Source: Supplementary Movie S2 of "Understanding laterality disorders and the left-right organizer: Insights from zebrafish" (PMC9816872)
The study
The authors review human disorders of left-right organ placement and what zebrafish embryos have taught about the left-right organizer. In zebrafish this is Kupffer's vesicle (KV), a transient fluid-filled cavity in the tailbud, lined by a single layer of epithelial cells that each project one cilium, about 5 µm long, into the lumen.

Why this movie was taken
It illustrates KV cilia in a live, wild-type, untreated embryo at the 8-somite stage, in dorsal view. It is a single greyscale transmitted-light-type panel; no fluorescent marker is mentioned. It was captured at 117 frames per second and is played back at 10 frames per second, so it is slowed nearly 12-fold. The printed clock (hours:minutes:seconds.milliseconds) runs from 0 to 2.894 s. No scale bar is given, and the direction of anterior is not stated for this movie.

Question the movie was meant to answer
What do the cilia inside KV do over a few seconds at this stage; do they move, and if so, in what manner?

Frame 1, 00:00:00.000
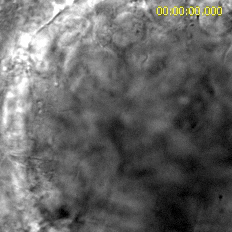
This is Kupffer's vesicle, the zebrafish left-right organizer: a single-layered epithelium enclosing fluid in the tailbud, each lining cell projecting one cilium of about 5 µm into the lumen. From other work, the dorsal forerunner cells build this vesicle, and dynein motors slide microtubule doublets in its motile cilia so that they rotate, typically at tens of beats per second. Because the cilia are tilted and crowded anteriorly and dorsally, their beating drives a net flow, counterclockwise in dorsal view. Lining cells respond more strongly on the left, where *dand5*, a Nodal inhibitor, is lowered, allowing *southpaw* to act on the left side. By 8 somites this flow is normally established.

Here, contrast comes from refractive differences, so unlabelled cilia appear only as faint threads. The granular, cell-filled tissue along the margin curves around a smoother region that is probably the lumen. Several short, gently curved threads, one S-shaped, lie within or over it and are probably cilia caught at single positions in their stroke; the longer dark line in the bordering tissue is more likely a cell or tissue boundary. One frame cannot separate a beating cilium from a still one. At 117 frames per second, a 30 Hz beat would get only about four frames per cycle, so the coming frames should test motility and stroke form.

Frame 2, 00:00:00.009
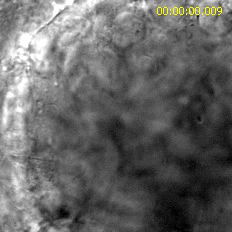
At least some of the lining cells' cilia are motile, and they move far within about 9 ms. The S-shaped cilium has lost that outline, leaving only a faint arc near its former place, and the thread at the far side is no longer visible. Near the bright margin, a faint straight thread has given way to a small hook, and another short hooked profile has appeared deeper in the vesicle. The surrounding cells hold their positions, so tissue drift cannot explain this.

Dynein-driven bending is the likely cause: at about 30 Hz, one frame interval would cover roughly a quarter of a cycle. A compact dark dot also vanishes; it may be a cilium seen end-on that swung out of focus. Flow in KV, typically around 10 µm per second in other work, would carry a particle only about 0.1 µm in this time. Two positions cannot yet distinguish rotation from side-to-side beating, or give direction or frequency.

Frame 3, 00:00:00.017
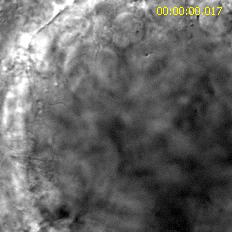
The cilia keep beating, and each seems to be at a different point in its cycle. Near the bright margin, the short hooked profile has opened into a longer, gently curved thread, as if more of that cilium now lies in the focal plane. The cilium that left a faint arc now shows as a compact dark dot with a short tail, probably a shaft pointing nearly along the line of sight. The hooked cilium deeper in the vesicle has almost vanished, while a faint straight thread has appeared beside the rounded cells. The surrounding cells stay in place.

This exchange between long and near end-on profiles strengthens the idea that cilia swing through depth, as dynein-driven rotation would make them do. A planar beat seen edge-on could look similar. The mixed changes suggest that neighbouring cilia are not locked in phase, as expected if each cell drives its own axoneme. Three positions still give no rotation direction, and no cilium has clearly completed a cycle.

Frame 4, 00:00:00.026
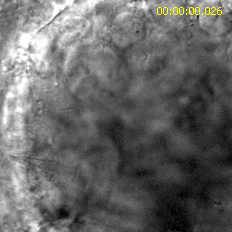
The cilia go on beating around fixed sites, as expected if each shaft is anchored by a basal body in its own lining cell. The cilium that was a compact dark dot with a short tail is again a small hooked thread close to its opening S-shape, so its shaft has swung from near the line of sight back across it. Near the bright margin, the curved cilium has again become a faint, straighter thread reaching farther into the vesicle, as at the start. Both have therefore nearly closed a cycle in three frame intervals, which suggests a beat in the upper thirties of hertz, unless a much faster one is hidden.

The thread beside the rounded cells has gone. On the far side, a short dark profile lies beside the place where the compact dot stood at the start, so it is probably the same cilium at another point of its stroke. The dot-to-hook change fits a shaft sweeping through depth, which favours rotation without excluding a tilted planar beat. Direction remains open. Surrounding cells hold still.

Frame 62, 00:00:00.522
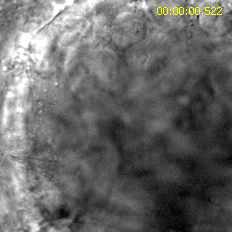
The cilia keep up a steady, repeating beat half a second later, rooted at the same sites in an epithelium that has not shifted. The cilium beside the rounded cells again shows its S-shaped posture, after passing through a faint straight thread and then a compact dot. The marginal cilium goes from short hook to long thread and now slants farther into the vesicle. Over this half-second both beat at about 36 to 37 Hz, a cycle of roughly 3.2 frames, and their relative timing shifts by less than a fifth of a cycle.

Not every cell keeps that pace: the hooked cilium on the far side repeats at only about 24 Hz, and two others there at about 33 to 34 Hz. Each cell therefore seems to set its own axonemal rhythm. In other work, wild-type KV cilia at 7–8 somites beat at 40 ± 4 Hz [PMC5608511], so a beat fast enough to be hidden by this sampling is unlikely. The recurring near end-on phase favours rotation over flat beating. Sustained ATP-driven dynein activity probably maintains this, and in other work such beating drives KV flow; no flow is visible here.

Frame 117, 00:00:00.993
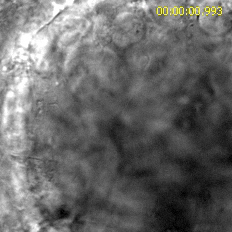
The lining cells keep their cilia beating at the same pace as half a second earlier, and the epithelium has not moved or changed shape. The cilium beside the rounded cells passes from a faint arc to a longer arched thread, then to a compact near end-on dot, and is now close to its first arc again. The cilium near the bright margin goes from a short thread to a long curved one, then to a faint slanting one, and back to a short hook. Both still beat at about 36.5 Hz, and their timing relative to each other moves by only about a tenth of a cycle, so near-equal rates hold them almost in step without proving that they are coupled.

On the far side, another cilium turns from a dark dot into a faint hook. Repeated sweeps through depth at several cells support a rotation-like stroke, probably sustained by ATP-fuelled dynein. Any resulting flow remains unseen.

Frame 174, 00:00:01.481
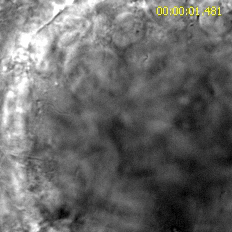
The lining cells keep their cilia beating nearly half a second on, from unmoved attachment sites. The cilium beside the rounded cells runs from a small S-shaped hook to a faint arc, then a compact near end-on dot, and back to the hook. The marginal cilium goes from slanting thread to short hook, then long curved thread, and slants again. Both still beat at about 36.5 Hz.

Their relative timing has changed slightly: the near end-on dot now coincides with the marginal cilium's long curved posture, whereas half a second ago it coincided with the slanting one. The slip is only about a sixth of a cycle over some 18 beats. It suggests slightly different rates rather than tight hydrodynamic locking; each axoneme probably keeps its own dynein-driven rhythm. The far-side cilium shows as a dark hook, then a dot, but does not reappear within these frames, because it beats at only about 23 Hz and needs five frames per cycle. Flow remains unseen.

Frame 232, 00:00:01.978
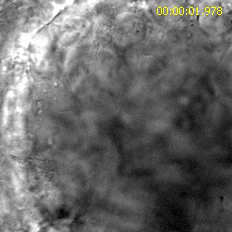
The lining cells keep their cilia beating nearly two seconds in, and the epithelium holds its shape. The cilium beside the rounded cells still goes from faint arc to near end-on dot to hook and back towards an arc. The marginal cilium repeats its hook, long thread and slanting thread. The marginal cilium stays near 36 Hz, but the other has quickened to about 37 Hz.

Their relative timing has therefore slipped by about half a cycle, and the dot now coincides with the marginal cilium's short hook. This supports separate, at most loosely coupled rhythms, each probably set by its own axoneme.

On the far side, one cilium's visible part shifts round through spot, hook and smaller spot, counterclockwise as viewed. It takes about five frames per cycle, so this order is well enough sampled to trust unless the cilium beats near 93 Hz, far above KV rates in other work. A second far-side cilium, at about 34 Hz, turns from faint profile to compact dark dot as it repeats the stroke it has shown since the start. Fluid flow remains unseen.

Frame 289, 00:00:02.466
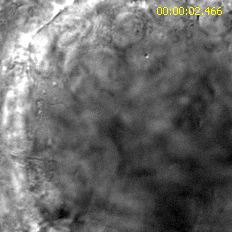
The lining cells keep their cilia beating about two and a half seconds in, with the epithelium still holding its shape, so the beat shows no sign of fading. The cilium beside the rounded cells still goes from near end-on dot to hook to arc and back to the dot. The marginal cilium goes from long thread to slanting thread to short hook, then extends again. The marginal cilium holds about 36.4 Hz, while its neighbour now runs at nearly 38 Hz.

Their timing has therefore shifted faster, by about 0.7 of a cycle in this half-second. The dot now coincides with the marginal cilium's extended thread, rather than with its short hook. The earlier slips were smaller, so the cilium beside the rounded cells has sped up slightly while the marginal one has not, as expected if each axoneme regulates its own rate.

The far-side cilium that made a compact dark dot now appears only as faint spots and a short streak, then vanishes, probably because it sweeps through the focal plane at another phase. Fluid flow remains unseen.

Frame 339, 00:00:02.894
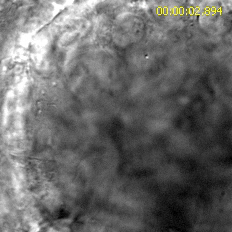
The lining cells are still driving their cilia at much the same pace as the movie ends, while the epithelium around them stays still, so ATP-fuelled dynein activity probably continues unabated. The cilium beside the rounded cells passes from near end-on dot to hook to long arch and back to the dot. The marginal cilium goes from short hook to long thread to slanting thread and back. They beat at about 37 and 36 Hz.

The dot once more coincides with the marginal cilium's short hook, as at 1.978 s, after a further slip of about a third of a cycle, so the pair is not locked. One far-side cilium forms a compact dot, then a smaller, shifted spot, and fades; another briefly shows as an arc.

Cilia at several cells therefore move continuously. Two far-side cilia have kept tracing open, counterclockwise loops as viewed, at about 24 and 34 Hz, whereas a planar beat would retrace one line or arc. In other work, KV cilia rotate clockwise when viewed from tip to base [PMC4980428], so these two are probably seen from base to tip, hanging from the dorsal roof. The resulting flow, known from other work, is not visible here.

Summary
Kupffer's vesicle (KV) is a fluid-filled organ whose lining cells each carry one cilium. In other work, dynein bends motile KV cilia into tilted rotation, and the resulting flow biases Nodal signalling to the left. Here, at least eight cilia beat without pause from 0.000 to 2.894 s, while the surrounding epithelium held still. The cilium beside the rounded cells changed from S-shaped thread (0.000 s) to near end-on dot (0.017 s), and made similar dots until the end. The marginal cilium alternated between short hook, long curved thread and slanting thread. Both beat at about 36 to 38 Hz, roughly 3.2 frames per cycle. Others kept their own rates, from about 24 Hz on the far side to 38 Hz; the regular kymograph banding is one at about 34 Hz. Two far-side cilia swept open loops, counterclockwise as viewed. Steady, ATP-fuelled dynein activity probably sustains this. Flow and *southpaw* signalling were not visible, and no carried particle was seen crossing the lumen.

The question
Yes, KV cilia move: they beat continuously and repetitively about fixed attachment sites, as the posture changes at 0.000–0.026 s and the unbroken rhythm to 2.894 s show. The manner is rotation, most clearly at two far-side cilia. Their shafts pass in order around a closed loop, which a planar beat retracing one path would not do. Cilia seen from the side, such as the marginal one, sweep out a wedge instead, consistent with a tilted cone, though for these a planar beat is less firmly excluded. Direction depends on the true rate being the one read here. A beat of 80 to 90 Hz would look the same but reversed at 117 frames per second, yet wild-type KV cilia at 7–8 somites beat at 40 ± 4 Hz [PMC5608511], so that is unlikely. Anterior is unmarked, so the strokes cannot be related to the body axes.

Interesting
First, cilia in one KV share neither rate nor phase. Rates ran from about 24 to 38 Hz. The marginal cilium and the one beside the rounded cells stayed within about a quarter of a cycle of their starting relation for 1.5 s, then slipped by about one and a half cycles as the latter quickened from 36.5 to nearly 38 Hz. This could mean independent axonemal rhythms with weak fluid coupling. I am confident of the slip, less so of its cause; imaging above 500 frames per second, with the fluid's viscosity altered, would test it.

Second, some cilia are seen nearly end-on, tracing loops and dots, and others from the side, as hooks and threads. In other work KV cilia turn clockwise from tip to base [PMC4980428], so the counterclockwise loops probably belong to dorsal-roof cilia pointing away from the viewer, and the wedges to cilia on the side walls. My confidence is moderate; three-dimensional imaging of labelled cilia and basal bodies would settle it.

Third, a thin line crossing the lower part of the bright margin stays put and shows no beat throughout. About 16% of KV cilia are still immotile at this stage in other work [PMC5608511], so it could be one, possibly sensory, but is more probably a cell boundary. My confidence is low; Arl13b and membrane labels in live embryos would distinguish them.

